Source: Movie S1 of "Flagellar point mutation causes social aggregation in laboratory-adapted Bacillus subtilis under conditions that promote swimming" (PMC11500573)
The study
The authors grew the ancestral strain NCIB3610 in LB batch culture for about 300 generations, isolated strain SH2, sequenced it and study its motility. B. subtilis normally swims with flagella distributed around the cell. SH2 carries about a dozen sequence changes, including one in the flagellin gene hag (A259T) and one in the chemotaxis gene cheA (M152K).

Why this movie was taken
To look at live SH2 cells from broth culture; companion movies show ancestral 3610 and a cheA deletion in 3610. A mid-log phase LB culture was mounted as a small drop under a coverslip bridge and imaged by DIC, 250 ms between frames; 40 frames, so about 10 s if all are consecutive. Single greyscale panel, cropped by the authors, with no fluorescent marker, printed clock or scale bar. Cells may drift in and out of focus, since the drop is liquid.

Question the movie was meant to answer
How do SH2 cells move, if at all, and what happens when cells meet?

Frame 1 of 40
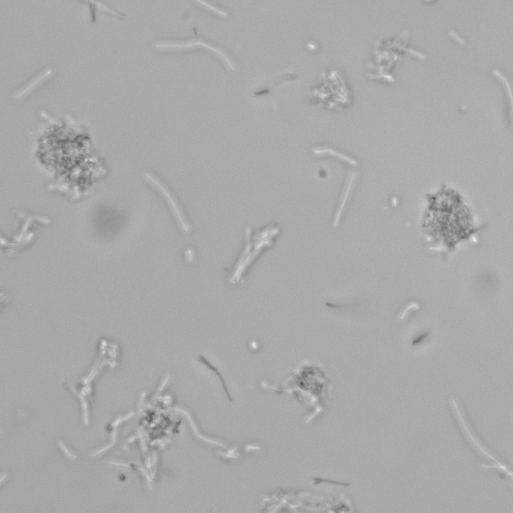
The cells are *Bacillus subtilis* SH2, rod-shaped bacteria suspended in broth. In the ancestral strain, flagella spread over the cell bundle behind it and push it through runs broken by tumbles. The kinase CheA phosphorylates CheY, and in this species CheY-P favours the counterclockwise motor rotation that produces runs, so losing CheA makes cells tumble. SH2 carries changes in both CheA and Hag, the protein that builds the filament, so its swimming could be altered through motor switching, filament shape, or both. The movie tests whether the cells move, and whether they stay together after meeting.

The population is already strongly clustered. Short single rods and long, bent filaments, probably unseparated chains, lie among loose groups, a side-by-side bundle and compact balls of what look like dozens of cells or more. Mid-log cultures of the ancestor are known to mix single cells and chains, but these balls are not simple chains, because rods point in many directions and some protrude from the edges. Entangled flagella, matrix or sticky cell walls could hold them together; DIC does not resolve flagella here, so the cause is open. Dark or blurred rods probably lie at other depths or tilted. One frame cannot show which cells swim, or whether the clusters formed by collision or growth.

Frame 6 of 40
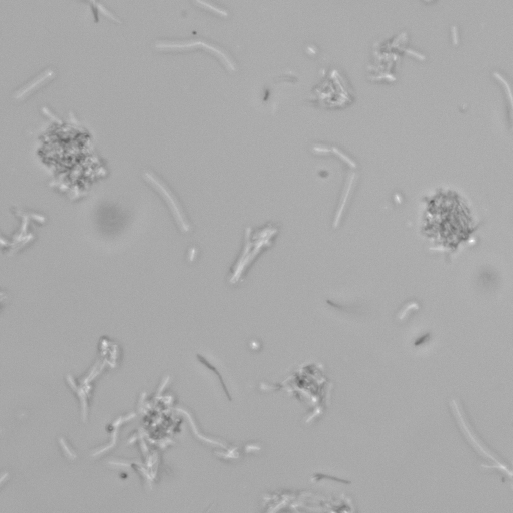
The SH2 cells are not making swimming runs: over about 1.25 s no free rod travels more than roughly a body length. At the tens of micrometres per second known for swimming *B. subtilis*, a running cell would have crossed several body lengths. Short rods instead turn nearly in place. One near the small triangular cluster swings from almost horizontal to upright, and another beyond the neighbouring clump turns upright too. Thermal motion can turn rods this small by tens of degrees in a second, so this alone does not prove that flagella are driving them. Long chains, which have far more drag, barely move.

The clusters are more suggestive. Cells in the balls shift or tilt, and rods on the right-hand ball and the loose lower clump change their arrangement while each cluster stays put. Motors pulling in uncoordinated directions could cause this, though slight rolling or focal drift is possible. No cells clearly join or leave, so how clusters form remains open.

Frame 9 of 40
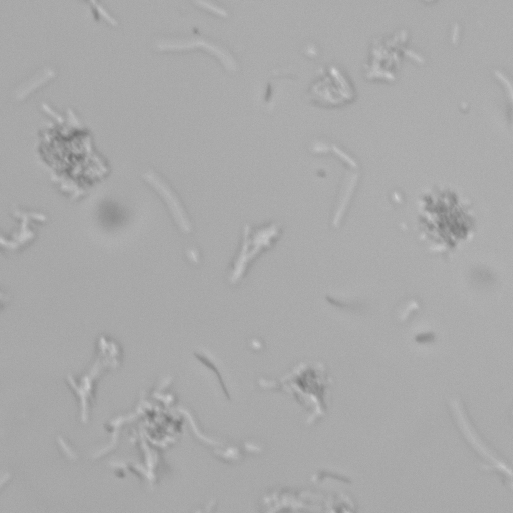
The SH2 cells still turn rather than travel, and no run appears over this further 0.75 s. The short rod at the end of the long curved chain swings through vertical to lean the other way, while the dark rod in the lower right flattens from oblique to horizontal. They turn in opposite senses, so bulk flow in the drop is an unlikely cause, and Brownian rotation could do both over so short a time. The short rod near the upper right edge tips slowly past upright, in the direction it took before.

One chain begins to come apart. In the chain above the central bundle, the short end rod was continuous with its neighbour at frame 6; a narrow gap now separates them at the sharp bend. Daughter cells may be parting where a finished septum is being cut, or an unseen strand of wall may still hold them; a softer focus in the last step leaves the gap's width uncertain. The other long chains hold their positions and shapes.

The balls and loose clumps keep their outlines and protruding rods, so their cells are bound firmly enough to stay together. Most cells lose sharpness together in the last step, pointing to a focal shift, so the changed texture of the right-hand ball and loose lower clump adds little evidence for cells pulling inside them. No cell clearly joins or leaves a cluster.

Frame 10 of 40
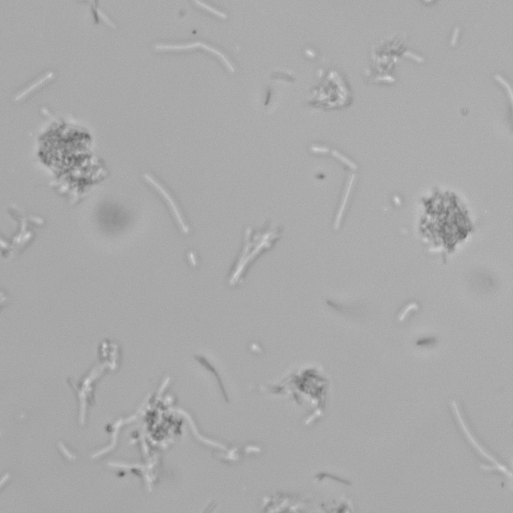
The SH2 cells stay essentially where they were over this 0.25 s: free rods and chains keep their places, and none starts a run. Nearly all cells sharpen together, including those far apart, so the focal plane has shifted back. The new grain in the two large balls therefore cannot be read as cells pulling on one another, and the earlier texture changes there are weaker evidence for motor activity than the frame 6 note suggested.

The sharper view does clarify how cells are joined. The chain above the central bundle consists of straight segments meeting at abrupt angles. The gap at its end rod, which opened in the last second, is now plain and spans about a third of that rod's length. The rod still lies close to the end of its neighbour, so it may be a daughter cell coming away or one held by a thin strand of wall. In the bundle, rods lie side by side, an arrangement that end-to-end linkage alone does not explain, so some lateral adhesion or flagellar entanglement probably helps. No cells visibly join or leave a cluster.

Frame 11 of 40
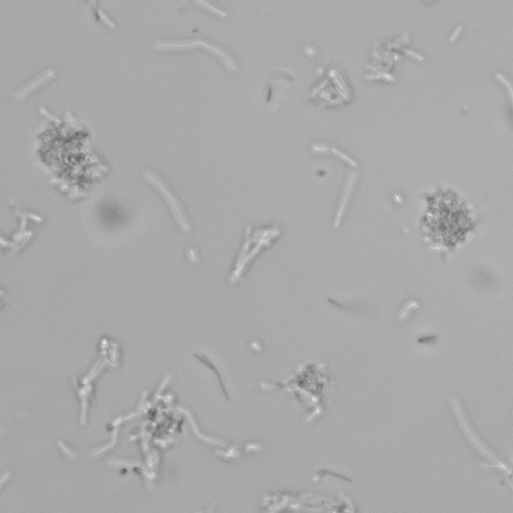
The SH2 cells again make no runs over this 0.25 s, and no rod or chain visibly joins or leaves a cluster. The clearest free-cell movement is a short rod near the upper right edge, which tips perhaps 15–20° further from upright with almost no travel. Brownian rotation can explain a turn that small, so it does not show that flagella are working.

Focus has shifted again: several long chains broaden and fade while rods inside the clusters become clearer, so the new grain in the balls is not evidence of cells moving. It does show that the clusters have depth. The triangular cluster now resolves into rods lying along its sides, and the clump beyond it into short rods at mixed angles. Contacts therefore seem to form along cell sides as well as at poles, which fits lateral stickiness or tangled flagella better than incomplete separation alone, though neither cause is visible.

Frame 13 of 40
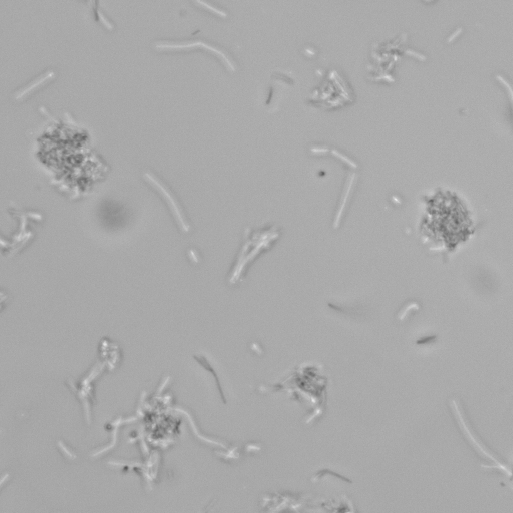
The SH2 cells still do not run over this 0.5 s, but some pivot at their attachments. In the loose chain-like cluster at lower left, the hanging rod swings about 10° around the crowded junction, mostly in the second 0.25 s. A side rod there shifts the opposite way, as if the two turned together, while the arm leading to the small upper clump holds its angle. The junction therefore seems to hold cells without locking their orientation, as a flexible wall link or tangled flagella might. Thermal motion or weak flagellar thrust could drive the swing.

Among free cells, the short rod near the upper right edge keeps tipping, roughly another 15°, while the dark rod at lower right tilts slightly back from horizontal. That reversal weakens frame 9's suggestion that progressive turning fits flagellar thrust. Free chains have sharpened with focus, so altered grain in the balls remains uninformative. No cells visibly join or leave.

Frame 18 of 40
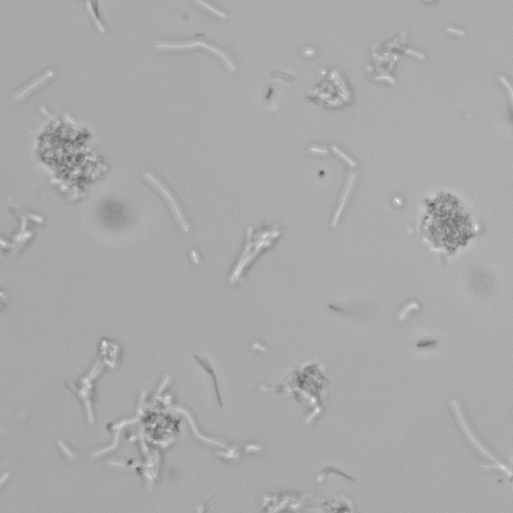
The SH2 cells still make no runs over this 1.25 s, but one free rod is turning faster and more steadily than before. The short rod near the upper right edge turns about 60° through horizontal in the same direction as in every earlier interval, bringing its total to roughly 155° in the 4.25 s since the movie began, while its centre moves less than a body length. Such persistence suggests a flagellar torque without organised thrust, as expected if bundles form poorly or the cell keeps tumbling, though a rare Brownian excursion is still possible.

The linked cells bend mainly at their joints: the lower arm of the bent chain beside the large branched cluster swings several degrees, and the hanging rod of the loose lower-left cluster keeps pivoting. At the upper left edge a rod swings across the line of another, probably at a different depth. Compliant cell-cell links thus hold while thermal or weak motor forces flex them. The end rod of the chain above the bundle drifts slightly farther from its neighbour. The right-hand ball changes in grain and at its edge, possibly by rocking, but stays intact. No cell visibly joins or leaves a cluster.

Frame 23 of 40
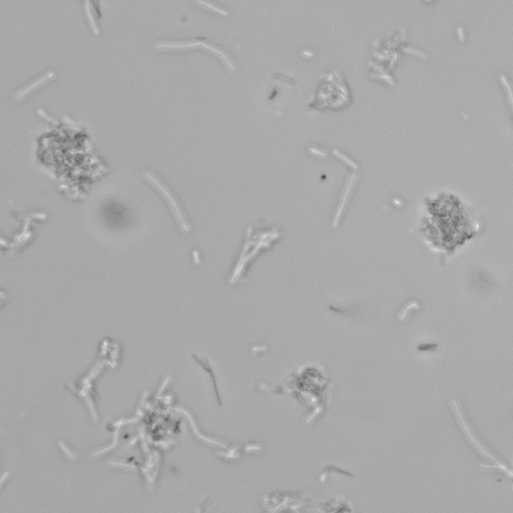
The SH2 cells still spin and flex without swimming: no free rod starts a run over this 1.25 s. The short rod near the upper right edge turns about 60° more the same way, ending almost upright. Its total is now roughly 215° in 5.5 s, with little travel. The short rod above the loose lower clump turns the other way by perhaps 30°, so shared flow does not explain both. The first rod's turning is uneven but has not reversed, unlike that of other short rods, so uncoordinated flagellar torque gains ground over Brownian rotation.

A free cell also comes close to a chain. A short dark rod drifts down to the bend of the uppermost chain and lies almost parallel to it, less than a body length away; its contrast suggests a different depth, so contact is not shown. In the clump beside the triangular cluster, the lowest rods go from nearly level to oblique while the protruding rod stays attached; nearby free cells keep similar sharpness, so rocking in depth is likelier than refocusing. The lower-left hanging rod swings again, about 8°, without detaching. The bonds look compliant but durable, and no cell clearly joins or leaves a cluster.

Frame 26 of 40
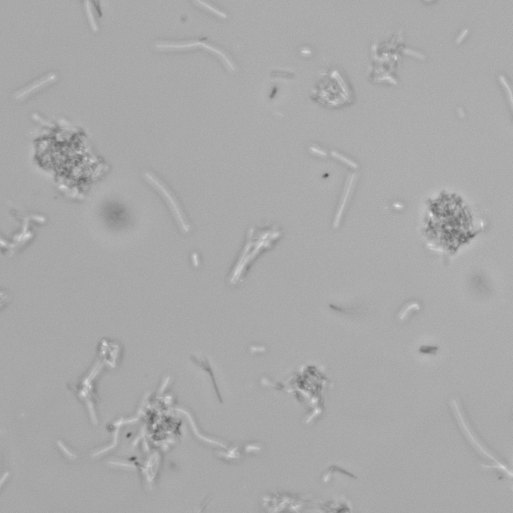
The SH2 cells still turn and flex without swimming. The short rod near the upper right edge tips through upright and about 50° in 0.75 s, fastest at the end, while its centre barely moves. Each 0.25 s step carries it about 15–20° the same way, so its direction is not in doubt, and it has now turned some 265° in 6.25 s. Brownian rotation keeps no direction, so flagellar torque without organised thrust becomes the likelier explanation for this cell.

At the uppermost chain, one end of the short dark rod now reaches the bend of the chain, in projection at least; the chain does not move, so they may be at different depths. In the clump beside the triangular cluster, the lowest rods swing back toward level while the protruding rod hardly moves, so frame 23's shift looks more like reversible rocking than lasting rearrangement. The upper-left ball turns about 3° counterclockwise as a unit, fitting cells held firmly in a shared mass and no more than thermal rocking would give. A rod sharpens along the triangular cluster's side, probably as the cluster rolls. No cell clearly joins or leaves.

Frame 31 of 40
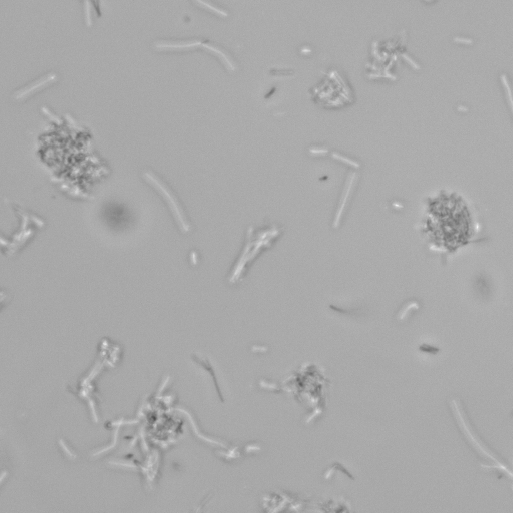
The SH2 cells still do not run, and the upper-left ball rocks back. Having turned slightly counterclockwise in the previous interval, it swings about 5° clockwise, nearly all in the first 0.5 s, and then stays near that angle; its protruding rod shifts with it while the nearby long chain holds still. Brownian rotation falls steeply with size, and for a mass probably ten or so micrometres across only a few degrees would be expected. A swing this small that merely undoes an earlier one needs no motors, though weak unbalanced torque or local flow remains possible.

The short rod near the upper right edge turns another 60° or so in its established direction, slowing toward level. The clump beside the triangular cluster flexes too: its protruding rod, nearly still in the last interval, now swings almost 20° without detaching. A thin rod shows more fully at the right-hand ball's edge, probably swinging or rolling into view.

The short dark rod comes to overlap the uppermost chain just beside its bend. The chain neither bends nor shifts, so the two may be touching or one may lie above the other. No cell clearly joins or leaves a cluster.

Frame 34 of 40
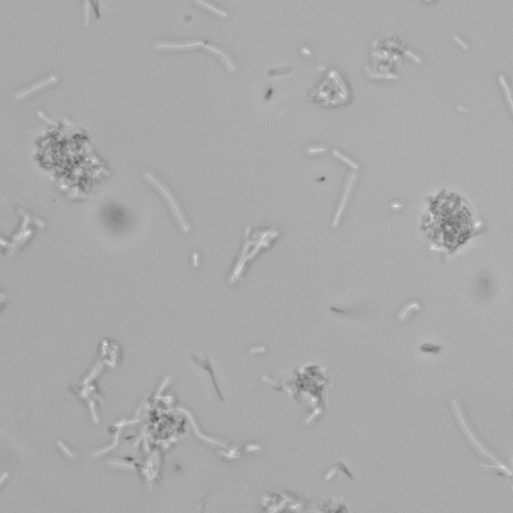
The SH2 cells still make no runs, but the short rod near the upper right edge keeps spinning. It turns about 35° more in its established direction, advancing at every step and fastest at the end, which completes roughly one full turn in the 8.25 s since the movie began. Brownian rotation of a rod perhaps 3 µm long would typically give 70–110° in that time and would reverse often, so flagellar torque without organised thrust is the likelier explanation for this cell. The small rod beside the long curved chain only rocks out and back, as thermal motion would do.

The upper-left ball swings a few degrees counterclockwise again, so it rocks to and fro rather than spinning. In the chain above the bundle, the middle segment pivots about 10° and the end rod tilts the other way. The gap between them widens to about half the end rod's length, so they no longer move as one hinged pair; the end rod is either loose or held by something too fine to see. The short dark rod at the uppermost chain tips toward end-on over the chain without moving it. No cell clearly joins or leaves a cluster.

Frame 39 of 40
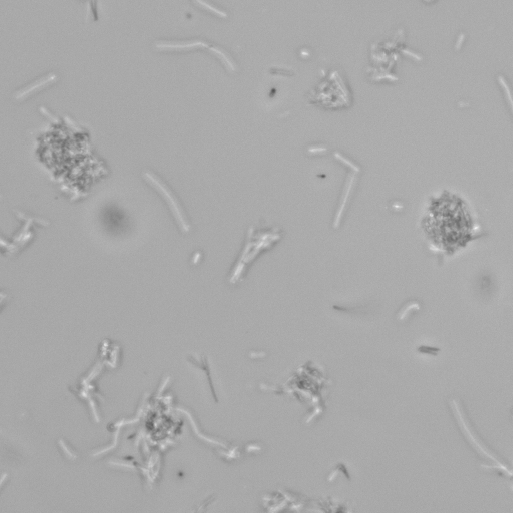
The SH2 cells continue as they began: turning, flexing and held together, with no swimming run in this 1.25 s. The short rod near the upper right edge turns about 65° more in its established direction, passing through upright, which brings it to roughly 430° in 9.5 s with little travel. That strengthens the case for flagellar torque without organised thrust, but only for this cell. The small rod beside the long curved chain tilts late by perhaps 20°, and the dark rod at lower right tips and returns, as Brownian motion would allow.

A free cell meets a chain, at least in projection: the short dark rod stands nearly end-on at the uppermost chain, then slips across it beside the bend and loses contrast. The chain does not bend or follow, so the cell is probably crossing above or below it, though loose contact is not excluded.

The triangular cluster's apex opens and the lowest rods of its neighbouring clump tilt again, probably by rolling and flexing, while both stay intact. Both large balls rock by a few degrees, with no sustained rotation. No cell clearly joins or leaves a cluster, so the movie shows durable cohesion but not how the clusters formed, or whether Hag or CheA changes cause it.

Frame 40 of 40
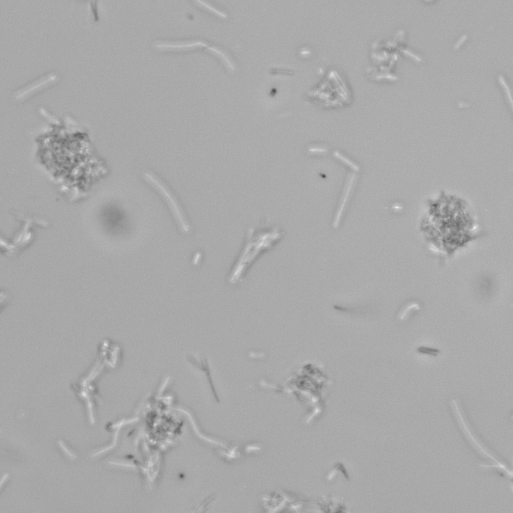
The SH2 cells end as they have behaved throughout: they turn and flex, but none runs in this last 0.25 s. The short rod near the upper right edge turns about 20° more in its established direction while its centre barely moves. That is roughly a turn and a quarter in 9.75 s and fits flagellar torque without organised thrust, though it is one cell.

The hanging rod of the loose lower-left cluster swings back roughly 10° without detaching, and the lowest rods beside the triangular cluster return toward level, so these links bend reversibly. The new grain in the right-hand ball and loose lower clump could be rolling or refocusing. The dark rod at lower right, treated earlier as a single cell, may be two cells side by side.

The short dark rod now lies across the uppermost chain, faint and interrupting the chain's outline, but the chain has not moved. A cell and a chain have therefore met in projection without a visible sign of sticking. No cell clearly joins or leaves a cluster. The movie shows cells failing to swim and holding together, but no meeting that reveals how lasting contacts form.

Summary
In *B. subtilis*, rotary motors turn flagella that bundle and push the cell; CheA signalling sets how often the motors favour running. SH2 has changes in both CheA and flagellin, and this movie alone cannot separate their effects. From 0 to 9.75 s no free rod makes a sustained run. Short rods turn and drift slightly, while long chains, with more drag, barely move. Most of this fits Brownian motion, because nearly all the short rods turn either way about equally. One short rod near the upper right edge is different: it turns the same way at almost every step from the first frame, about a turn and a quarter in all, probably by flagellar torque without organised thrust.

The clusters are present from the start and last throughout. Their attached rods swing and return, so the contacts are compliant but durable. Much of the changing grain inside the balls comes from focus or rolling. The upper-left ball rocks by up to about 5° in both directions, which thermal motion could nearly explain, so it is not evidence for working motors.

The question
Partly answered. Movement is fairly clear: these SH2 cells pivot, flex and drift but do not swim (frames 1–40), although 10 s of one cropped field could miss rare swimmers. The frame rate is not the reason. In the companion movies, taken at the same interval, most ancestral cells have changed place from one frame to the next, and so have single *cheA*-deletion cells, which pass a chain that stays put. Neither field contains compact balls like SH2's. Simple loss of CheA therefore does not explain SH2's lack of movement or its clumping. A flagellin change is a plausible cause of the first, since single substitutions in Hag can lock the filament straight and abolish swimming (PMC5643327), but the filament of SH2 is not visible here and its other mutations are not excluded.

Cohesion is also clear, because clusters keep their members throughout. What happens when cells meet is not. A short dark rod drifts to the bend of the uppermost chain, overlaps it by about frame 31 and lies across it by frame 40. The chain never bends or follows, so the cell may simply be passing above or below. A second short dark cell beside the branched cluster moves up to the end of an attached rod by about frame 20 and stays close to it until frame 40; it may have been caught or merely linger. Clusters could therefore form by collision, by incomplete separation, or both.

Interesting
1. The spinning rod turns persistently with little travel (frames 1–40). It could have working motors but no effective bundle, or one tethered flagellum. Moderate confidence that it is driven: picking one rod out of about ten does not explain so few reversals, although out-of-plane tilt distorts the angle and local flow is not fully excluded. Fast imaging with labelled flagella, and a motor-dead control, would test this.

2. Joined rods may fold toward side-by-side contact. The V-shaped pair near the lower edge closes from roughly 100° to 60° (frames 18–40), and at the upper left edge one rod swings across another. Folding could turn chains into bundles. Low confidence, as the rods also tilt in depth. Three-dimensional tracking with a membrane dye would help.

3. The end rod of the three-part chain is continuous with its neighbour through frame 6. A gap appears at frame 7, reaches about a third of the rod's length by frame 10 and about half by frames 34–40. The change is clear; its cause is not. Daughter cells may be separating, as autolysins cut the wall between them, or an unseen link may be stretching. Wall staining, longer imaging and altered autolysin activity would test it.

